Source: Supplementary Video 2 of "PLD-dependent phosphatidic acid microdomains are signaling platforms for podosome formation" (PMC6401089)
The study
The authors use inhibitors, a lipid sensor and fluorescence microscopy to ask what phospholipase D (PLD) and its product phosphatidic acid (PA) do in podosomes, actin-rich adhesion structures, of human monocyte-derived dendritic cells.

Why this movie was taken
It belongs to a pair of live recordings with two butanol isomers. n-butanol competes with water in the PLD reaction and so diverts PA production; t-butanol, used here, is not a PLD substrate. The cell expresses LifeAct-GFP, which labels F-actin; podosome cores are actin-rich. Single greyscale confocal view, no merged channels. The cell is first filmed untreated (label NT) for about 10 min, then in 25 mM t-butanol for about 10 min, then after washout (label WO). The caption gives one frame every 6.6 s and 24 min in total; the printed clock runs from 0 to 27 min. No scale bar is seen in the first and last frames. The identification rests on file order and caption.

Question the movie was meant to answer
What happens to the podosomes and actin of the cell before, during and after exposure to t-butanol?

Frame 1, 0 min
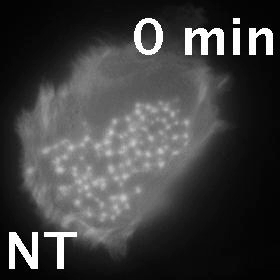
This dendritic cell is gripping its substrate through a dense field of podosomes, and it is still untreated. In other work, each podosome is a core of branched actin, built by WASP and the Arp2/3 complex, ringed by integrins and adaptors such as talin and vinculin. Actomyosin filaments link neighbouring cores, and each core normally lasts only minutes, so the array persists by constant assembly and disassembly. LifeAct-GFP reports only the F-actin here, so the adhesive rings are unseen.

Dozens of cores stand out as bright dots in a band across the ventral side, some evenly spaced and others merged into small clumps, which suggests active core actin polymerisation. The cell sector beside the band holds almost no cores, and the edge carries ruffles and bundled, spiky F-actin protrusions, so the cell is well spread and probably keeps a motile margin.

The experiment asks whether podosomes need phosphatidic acid made by PLD, a lipid that could act through PIP2 synthesis or by recruiting actin regulators. Because t-butanol is not a PLD substrate, it should leave this lipid supply intact while exposing the cell to similar alcohol and solvent stress. This stretch sets the baseline; turnover cannot be judged from one frame.

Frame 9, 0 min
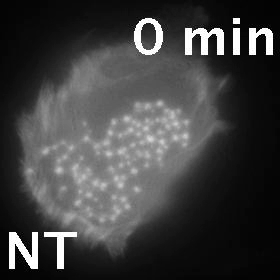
The untreated cell is remodelling its podosomes quickly while keeping the array as a whole in place. In under about a minute, a core at the central-facing border of the band, next to the core-poor margin on the cell's straight side, loses most of its F-actin. Another core a short distance along that border gradually brightens where there was little signal. A merged clump near the narrower end of the cell breaks into dimmer dots, while a core inside the dense part of the band strengthens, perhaps by fusing with a neighbour.

These changes build over several frames, so they probably reflect Arp2/3-driven growth outpacing disassembly in some cores and the reverse in others. Many cores, including isolated ones outside the main cluster, hold their position, consistent with their being anchored through adhesion rings. The band's outline and the spread cell edge barely change. The baseline is therefore a dynamic steady state, so drug effects should be judged by the whole population, not by the loss of single cores.

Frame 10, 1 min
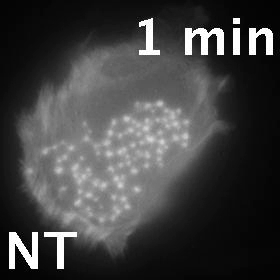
The untreated cell keeps its podosome array in steady state, with individual cores gaining or losing F-actin while the band neither spreads nor shrinks. At the end of the short row of cores bordering the core-poor sector, one core dims, while its brighter neighbours in the row persist. Within the dense part of the band, a core near the brightest one strengthens slightly. Most others stay in place with similar LifeAct-GFP signal, so over this interval actin assembly and disassembly probably remain nearly balanced in most cores, even if their filaments are being replaced.

In the core-poor sector, a thin F-actin arc, perhaps a cortical bundle or a small dorsal ruffle, stays in place; it looks slightly softer for this one step, which is too small and brief a change to call disassembly. No new cores form there, so podosome assembly stays confined to the existing band. The spiky margin also holds its shape, giving no sign of retraction or directed migration before t-butanol.

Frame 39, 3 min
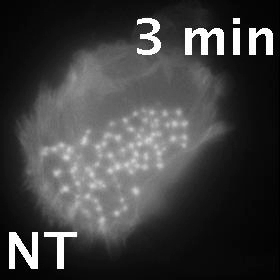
The untreated cell is now redistributing its podosomes as well as replacing them. The row of cores facing the core-poor sector persists at first, then loses F-actin over the last minute or so, leaving the border of the band slightly farther back. At the opposite end, a lone core near the spiky margin disappears and a core-poor gap opens within the cluster, while a dim core close to that margin brightens. An isolated core beside the straight edge persists throughout, so loss is local. Probably disassembly outpaces Arp2/3-driven assembly at these sites, with actomyosin links pulling surviving neighbours into new spacing.

In the core-poor sector, an F-actin arc becomes clearer; it may be a cortical bundle or dorsal ruffle. A small spike at the margin also withdraws, though the cell stays spread. Baseline thus includes shifts in array shape and local core loss before any t-butanol.

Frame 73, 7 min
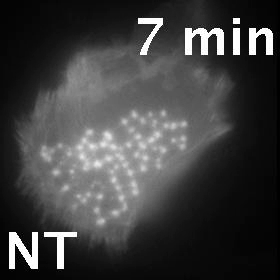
The untreated dendritic cell is reorganising its podosomes into uneven groups, still without alcohol. Around 5 min, cores fill much of the band's left half. By 7 min, many toward the spiky margin have dimmed or gone, while those in the middle have brightened and merged into a dense cluster, mostly in the last minute. Actin assembly probably outpaces disassembly there, with actomyosin links drawing neighbours together, though fusion and new cores are hard to separate.

Beside the straight edge, the formerly isolated core now sits at the end of a string, and a second string curves toward the narrow end. New podosomes may form next to old ones, or survivors may be left in lines as others dissolve. The opposite end of the band loses its corner core late.

In the core-poor sector, the F-actin arc becomes broader and irregular, favouring a ruffle over a stable bundle. The margin beyond the band's right end also protrudes outward, so the cell remodels its edge while keeping most of its adhesive array.

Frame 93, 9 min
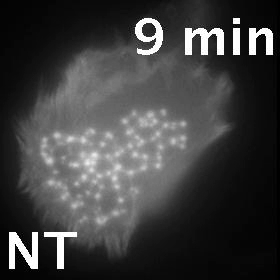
The untreated cell sends its podosomes through a round of loss and regrowth, showing how far the array can swing without alcohol. Over the first minute or so the dense central cluster thins, and the strings toward the narrow end break up, leaving the spiky-margin half sparse by about 8 min. Cores then return there quickly: a row lines the border facing the core-poor sector, others fill in toward the narrow end, and a new bright cluster forms nearer the cell's middle in the last frames. The end of the band away from the spiky margin keeps most of its cores, so a focus shift is an unlikely cause.

Many cores now sit in arcs around core-free patches. Probably disassembly frees actin and regulators that feed assembly nearby, as in the coordinated podosome waves described in other work.

In the core-poor sector, the F-actin patch spreads into a diffuse diagonal band, which again favours a ruffle. The cell stays spread, so a brief dip in core number alone would not show a t-butanol effect.

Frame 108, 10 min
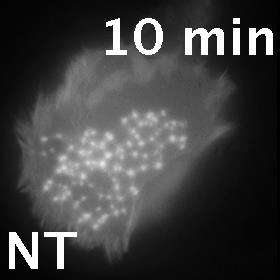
The untreated cell moves its podosomes inward from the spiky margin while keeping the array dense. The arc of cores nearest that margin and the adjoining row along the core-poor border lose F-actin, gradually at first and mostly after the clock reaches 10 min, leaving a few dim cores. Meanwhile cores brighten in the band's interior, where a patch that was nearly empty fills in, and a new core-poor gap opens toward the narrow end. Loss beside gain again suggests local recycling of actin and regulators, although some surviving cores may simply be pulled inward by actomyosin links. The opposite end mostly keeps its pattern, so the shift is regional.

A core beside the straight edge brightens, and a thin, straight F-actin bundle sharpens between it and the narrow end, perhaps a contractile cable. In the core-poor sector, the diagonal band and a patch near the edge become better defined, probably as ruffles. The cell thus nears the alcohol step with a full podosome array.

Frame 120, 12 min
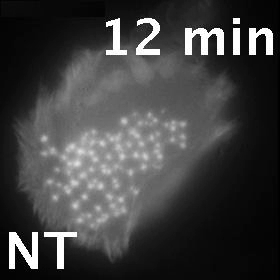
The untreated cell evens out its podosome array: clumped cores give way to more regularly spaced single ones, and the core-poor gap that opened toward the narrow end fills over about a minute. New F-actin dots appear inside that gap, while the clumps between it and the spiky margin break up. Regrowth in a recently cleared patch fits cycles of local disassembly and Arp2/3-driven reassembly. Even spacing may arise as actomyosin links balance tension between neighbours, though some cores could have moved in rather than formed anew.

At the end away from the spiky margin, most cores along the border with the core-poor sector dim gradually, but one at the inner end of that row brightens, so loss is again selective. The core beside the straight edge weakens, while the straight bundle running from it to the narrow end stays distinct, so the bundle does not depend on a strong core there and could be a lasting cable. Ruffles and cell spread change little. The label still reads NT, so t-butanol will meet a dense, actively renewing array.

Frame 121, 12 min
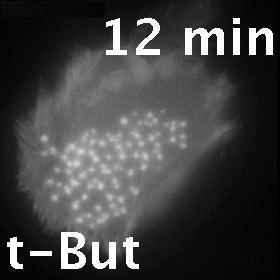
The dendritic cell enters t-butanol with its podosome array intact: the label has just changed from NT to t-But, and almost every core keeps its place and LifeAct-GFP signal. The evenly spaced cores toward the narrow end, the denser group near the spiky margin and the small cluster at the opposite end can all be matched one to one. A faint core group at the band's border facing the straight edge loses some F-actin, but single-core losses like this were common before treatment.

The alcohol therefore causes no immediate collapse of core actin, and the spread margin and ruffles also hold. This is only the first moment of exposure, however. Cores last minutes, so an effect on assembly, or a slow solvent effect on the membrane, would probably need several turnover cycles to show. The test is whether lost cores continue to be replaced.

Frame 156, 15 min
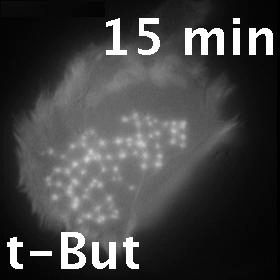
The dendritic cell keeps turning over its podosomes about three minutes into t-butanol, and lost cores are still being replaced. Cores near the spiky margin and along the border facing the core-poor sector first brighten into clumps, then thin; the outlying core closest to that margin fades. A gap opens late on the side facing the straight edge, leaving one isolated core behind. Meanwhile the group at the end away from the spiky margin gains F-actin, and cores beside it gather into short rows. The array looks somewhat sparser, but the untreated cell had comparable swings, so this is not clear evidence of a drug effect.

Since PLD can still make phosphatidic acid, Arp2/3-driven core assembly probably continues, with actin recycled between regions. The thin F-actin bundle from the narrow end persists and stands out more as the gap empties beside it, and by about 14 min a faint branch curves from it toward the far corner of the straight edge; it may carry tension along that edge. The ruffle-like band in the core-poor sector persists and the cell stays spread, giving no sign of general solvent toxicity.

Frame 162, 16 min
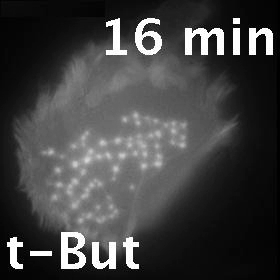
The dendritic cell continues to renew its podosomes in t-butanol, and over about half a minute many clumped cores resolve into separate dots. The central clump breaks into dimmer cores, and the short column joining it to the row along the core-poor sector loses its F-actin. The cores looping toward that sector near the spiky margin shrink to a short string, and several small cores between larger ones disappear.

Core assembly has not stopped. The outlying core nearest the spiky margin, which had faded, brightens again with a second dot beside it, and single cores strengthen in the interior and in the group at the opposite end. Probably the stronger cores keep recruiting Arp2/3 and actin while weaker neighbours disassemble, although some may have merged. The array is a little sparser, but within the untreated range.

The isolated core beside the gap, the ruffle-like band and the spread margin persist, so this still looks like ordinary turnover, as expected if phosphatidic acid production is intact.

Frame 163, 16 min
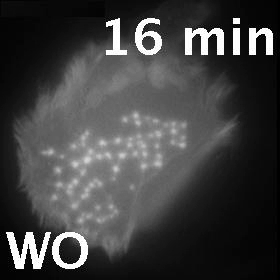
The dendritic cell comes out of t-butanol with its podosome array intact: the label has just changed to WO, and nearly every core can be matched to one present in the last t-butanol frame, with similar LifeAct-GFP signal. Only a faint core in the loop near the narrow end clearly loses F-actin, a loss typical of the untreated cell. Removing the alcohol therefore causes no immediate burst of core assembly or collapse, as expected if t-butanol had left phosphatidic acid production and Arp2/3-driven actin assembly running.

The ruffle-like band, the straight bundle and the spread margin also hold. The narrow end, until now hidden behind the label, carries a fringe of F-actin that need not be new.

By the printed clock the t-But label lasted only about four minutes, not the ten stated, so this movie tests a few core lifetimes at most. Washout serves mainly to show whether ordinary turnover continues.

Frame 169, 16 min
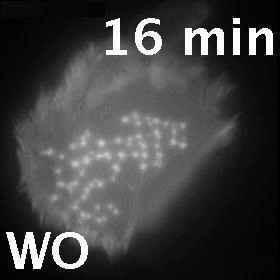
The dendritic cell goes on dismantling single podosomes while mostly holding its array in the first half minute or so after t-butanol is removed. The isolated core in the gap on the straight-edge side loses its F-actin gradually and is nearly gone by the end; nearby cores keep their signal, so this is real core disassembly rather than a focus shift. The looping group near the narrow end also opens up as its linking dots fade, and a core toward the spiky margin dims. Meanwhile two dots in the central row brighten into a short bar, so actin assembly probably continues there, unless the cores are merging.

The thin F-actin bundle beside the lost core, running from a corner core of the array toward the narrow end, keeps its strength as that core dissolves. It may be an actomyosin cable carrying tension from the podosomes, but it does not visibly respond to this loss. The ruffle-like band and spread margin persist. Core number slips toward the lowest value seen before alcohol, so washout brings no visible rebound.

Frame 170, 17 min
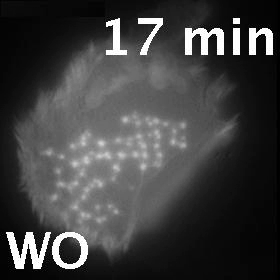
The dendritic cell keeps its podosome array nearly unchanged over this early washout interval, with core loss and core growth both confined to a few sites. In the row bordering the core-poor sector, at the end away from the spiky margin, one core loses much of its F-actin while its immediate neighbours stay bright, so this is probably local disassembly. In the same group, a small dot appears between two existing cores, and another strengthens beside the short column further in.

A faint dot also shows in the straight-edge gap, close to where the isolated core was lost. This may be a new core nucleating, or residual actin and adhesion proteins at the old site restarting Arp2/3-driven assembly; it is still too dim to tell. The thin bundle alongside persists, so it does not depend on a strong core there.

The ruffle-like F-actin and the spread margin hold, so removing t-butanol still brings no visible rebound, only ordinary turnover.

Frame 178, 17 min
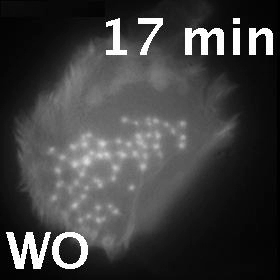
The dendritic cell builds a new podosome core in the straight-edge gap, which shows that it can still start actin assembly after washout. The faint dot noted there brightens steadily in place over less than a minute into a distinct core. It therefore now looks like real nucleation or regrowth, close to where the isolated core dissolved; fusion is unlikely because no neighbour is near enough. Arp2/3-driven polymerisation probably restarts at a site still carrying adhesion proteins or membrane lipid signals, though this label cannot show them.

Within the band, a core in the central row gains much F-actin, and so does the small dot between two cores at the end away from the spiky margin. Close to that dot an inner core of the corner group disappears, the short column loses its tip and the border row thins. The chain toward the narrow end also breaks into separate dots. Such paired gain and loss fits recycling of actin between regions, as before t-butanol, but losses now lead: the band is down to about 56 cores, below the untreated low of about 61.

The ruffle-like band softens and its end toward the spiky margin rounds into a patch, while the cell stays spread and the thin bundle persists.

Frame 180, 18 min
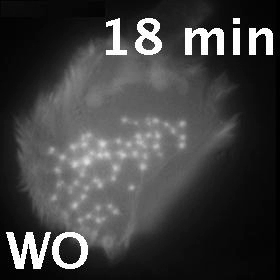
The dendritic cell leaves its podosomes essentially unchanged over this short washout interval: nearly every core, including the newly built one in the straight-edge gap, keeps its place and LifeAct-GFP signal. The interval is only seconds long, so it cannot show whether the new core is stable or a passing fluctuation. Actin within the cores is probably still being replaced, but this label cannot show that while gain and loss balance.

In the core-poor sector, the ruffle-like band keeps its separate rounded patch toward the spiky margin, with only slight changes in how sharp its border looks. The soft outline suits a dorsal ruffle or membrane fold above the adhesive plane, so the cell is probably remodelling its upper cortex independently of its podosomes. The thin bundle beside the gap and the spread margin also hold.

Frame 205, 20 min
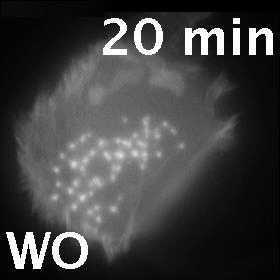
The dendritic cell keeps turning over its podosomes after washout, but it loses cores at both ends of the band faster than it replaces them, while the interior stays dense. The new core in the straight-edge gap fades within about half a minute, regrows by about 19 min as the tip of a short string, then dissolves completely; the dim dot left at the end of the string is its neighbour. Repeated loss and regrowth at one site suggests an adhesion or membrane signal outlasting the core's F-actin, or an oscillating core of the kind described in other dendritic cells (PMC10202956).

At the end away from the spiky margin, the corner group shrinks to one core and the outlying border core stays faint, while cores nearby align into a column. Toward the spiky margin the outermost core disappears, and survivors ring a clearer core-free patch, probably through local disassembly and actin recycling. As the straight-edge side empties, the bundle's curved branch toward the far corner stands out between the corner cores and the edge.

The ruffle-like band separates further into patches, one of which broadens and gains a sharper edge, suggesting independent cortical remodelling. Single-core turnover resembles the untreated state, but about 50 cores remain against 61 or more before alcohol, so the array has not recovered; slow drift, light exposure or a delayed alcohol effect could each explain that.

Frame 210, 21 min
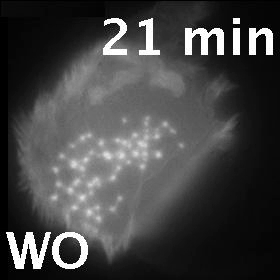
The dendritic cell keeps its podosome array in place after washout while single cores trade F-actin, most clearly in the short string at the straight-edge gap. There the dim core now at the tip regains strength over less than half a minute as the bright core next to it weakens. It sits farther inward than the site that was twice rebuilt, which stays empty, so this is a separate core renewing its actin rather than a third return at the old site. Paired gain and loss so close together suggests local competition for actin, though this label cannot show it.

Elsewhere, a core at the end away from the spiky margin brightens, while the column beside it thins into separate dots. A small dot also appears on the straight-edge side of the central row, so core assembly continues.

In the core-poor sector, the ruffle-like F-actin stays in separate patches, the broad one brightest. The cell stays spread, but its core number remains near 50, below anything seen before alcohol.

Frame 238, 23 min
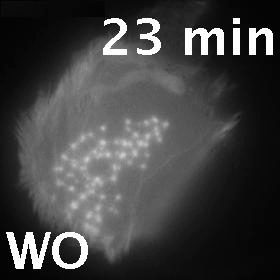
The dendritic cell redistributes its podosomes during washout, rebuilding one part of the array as another dissolves. At the end away from the spiky margin, the bright core on the straight-edge side fades first, then the lone corner core nearest the far corner loses its F-actin over less than a minute. The group facing the core-poor sector, recently sparse, then gains cores and becomes a compact cluster, mostly in the last minute, and the faint outlying border core beside it strengthens. Existing cores may also have been drawn inward, but several new dots favour renewed Arp2/3-driven assembly.

Farther inside, large clumps give way to smaller, more uniform cores, and some line up around a core-free patch, a ring-like arrangement also seen before t-butanol. The outermost core near the spiky margin and its narrow-end side dims.

The ruffle-like F-actin thins into a smoother arc as its rounded patch fades, and the thin bundle curving from the gap toward the far corner of the straight edge stands out in the emptied area. The local regrowth shows that core assembly still works after t-butanol, but the band holds only about 55 cores against nearly 80 on average before it.

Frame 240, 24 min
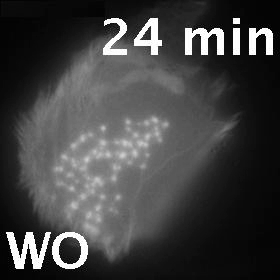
The dendritic cell leaves its podosome array essentially unchanged over this very short washout interval. Nearly every core keeps its place and LifeAct-GFP signal, including those in the newly rebuilt cluster facing the core-poor sector and those ringing the core-free patch. The regrown cores have therefore not collapsed at once, but the earlier fading of the core in the straight-edge gap warns against calling them stable. Core actin is probably still being replaced, with Arp2/3-driven assembly and disassembly close to balance, which this label cannot resolve.

The smooth F-actin arc in the core-poor sector, the thin bundle along the straight-edge side and the spiky margin also hold, so the cell shows no retraction or new protrusion. About eight minutes after t-butanol was removed, the cell still runs an organised array with clusters and a ring, but with about 55 cores it is roughly a third sparser than when the alcohol arrived. Core number has levelled off rather than recovered, and one cell cannot say whether the alcohol, light exposure or drift is responsible.

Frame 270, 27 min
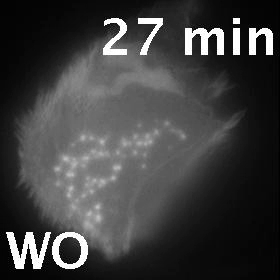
The dendritic cell dismantles much of its recently rebuilt cluster while extending the array beyond it, so the washout ends with a sparser, more open pattern. At the end away from the spiky margin, new cores appear around 25 min just past the corner core and strengthen into a short string. Over the next two minutes the row facing the core-poor sector fades and the cluster thins to a narrow chain. Arp2/3-driven assembly probably shifts to fresh adhesion sites as old ones dissolve.

Near the spiky margin, a lone core appears and vanishes within about a minute. A bright pair on the core-poor border grows, then loses its outer member, and the cores in the straight-edge gap are gone by the end. The core-free ring survives.

The ruffle-like arc broadens and gains a sharper border, suggesting cortical actin growth, while cell spread holds. Untreated cores also dipped and regrew, but the band falls from nearly 60 cores to just under 50 here, below the untreated low of about 61, so this is more than the swings seen at baseline. Its cause is open, and filming stops before any recovery could be seen. New cores still show that assembly works after t-butanol.

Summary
The dendritic cell grips its substrate with a band of podosomes, whose actin-rich cores are the dots seen with LifeAct-GFP. In other work, Arp2/3 builds these cores, integrin-adaptor rings anchor them and actomyosin links neighbours; here only F-actin is visible. Untreated (0 to about 12 min), the cell kept a dense array, on average nearly 80 cores, while single cores grew, dissolved or merged within about a minute. Whole regions also cycled: core number dipped to about 61 near 8 min and was back to about 80 by 12 min. Through t-butanol (about 12 to 16 min), cores kept their places at the switch, then went on turning over while their number fell to about 65. The fall continued to about 56 by 17 to 18 min, after washout, and then levelled off between about 46 and 60 with no rebound, although cores were still rebuilt, including a cluster by 23 min. The last frame holds just under 50. Meanwhile a ruffle-like arc in the core-poor sector kept changing shape, and the cell stayed spread.

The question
T-butanol caused no abrupt collapse of podosomes: cores matched one to one when it was added, still formed and dissolved up to 16 min, and carried on after washout. In the partner movie, n-butanol halved the detected cores, from about 126 to 62, within about three clock minutes and left only small remnants; a dense cluster then regrew after washout. The contrast fits PLD making phosphatidic acid that podosomes need, but no lipid was measured, and one cell per alcohol cannot prove it.

The answer is still partial, because t-butanol was not without change. The array lost about a third of its cores between 12 and 18 min and stayed below the untreated minimum. Focus is an unlikely cause, since the width of the cores did not change. Slow drift, light exposure or a delayed solvent effect could each contribute. The t-But label lasted about four minutes, not ten, and the printed clock runs slightly fast: every sixth frame of the file is a repeat, and 225 distinct frames at 6.6 s make about 25 min.

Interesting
First, a core in the straight-edge gap was lost by 17 min, rebuilt by 18, lost again, rebuilt by about 19.5 and gone for good by 20.5, while the next cores in its string cycled separately. The site may keep adhesion or lipid signals after its F-actin goes, or the core may oscillate; cores in other dendritic cells oscillate with average periods of five to eight minutes (PMC10202956), slower than this one at under two. Fairly sure of the recurrence, unsure of the cause; film vinculin or talin, and a phosphatidic acid sensor, with LifeAct.

Second, cores often lie in arcs around core-free patches (9 and 27 min), while loss in one region accompanies gain in another. Shared actin or regulators, or travelling waves like those reported in dendritic cell clusters (PMC5062568), could explain this. Fairly sure of the pattern; track all cores for spatial correlation, and photoactivate actin to test recycling.

Third, a thin bundle beside the straight edge persisted, and by about 14 min a branch already curved from it to the far corner; as podosomes left that side, the curve stood alone. The corner's protrusion lengthened mainly between about 5 and 15 min, so it did not follow the podosome loss. The bundle may be a contractile cable that marks the array's border, perhaps while the cell polarises. Unsure of its function; image myosin IIA and cut the bundle by laser.

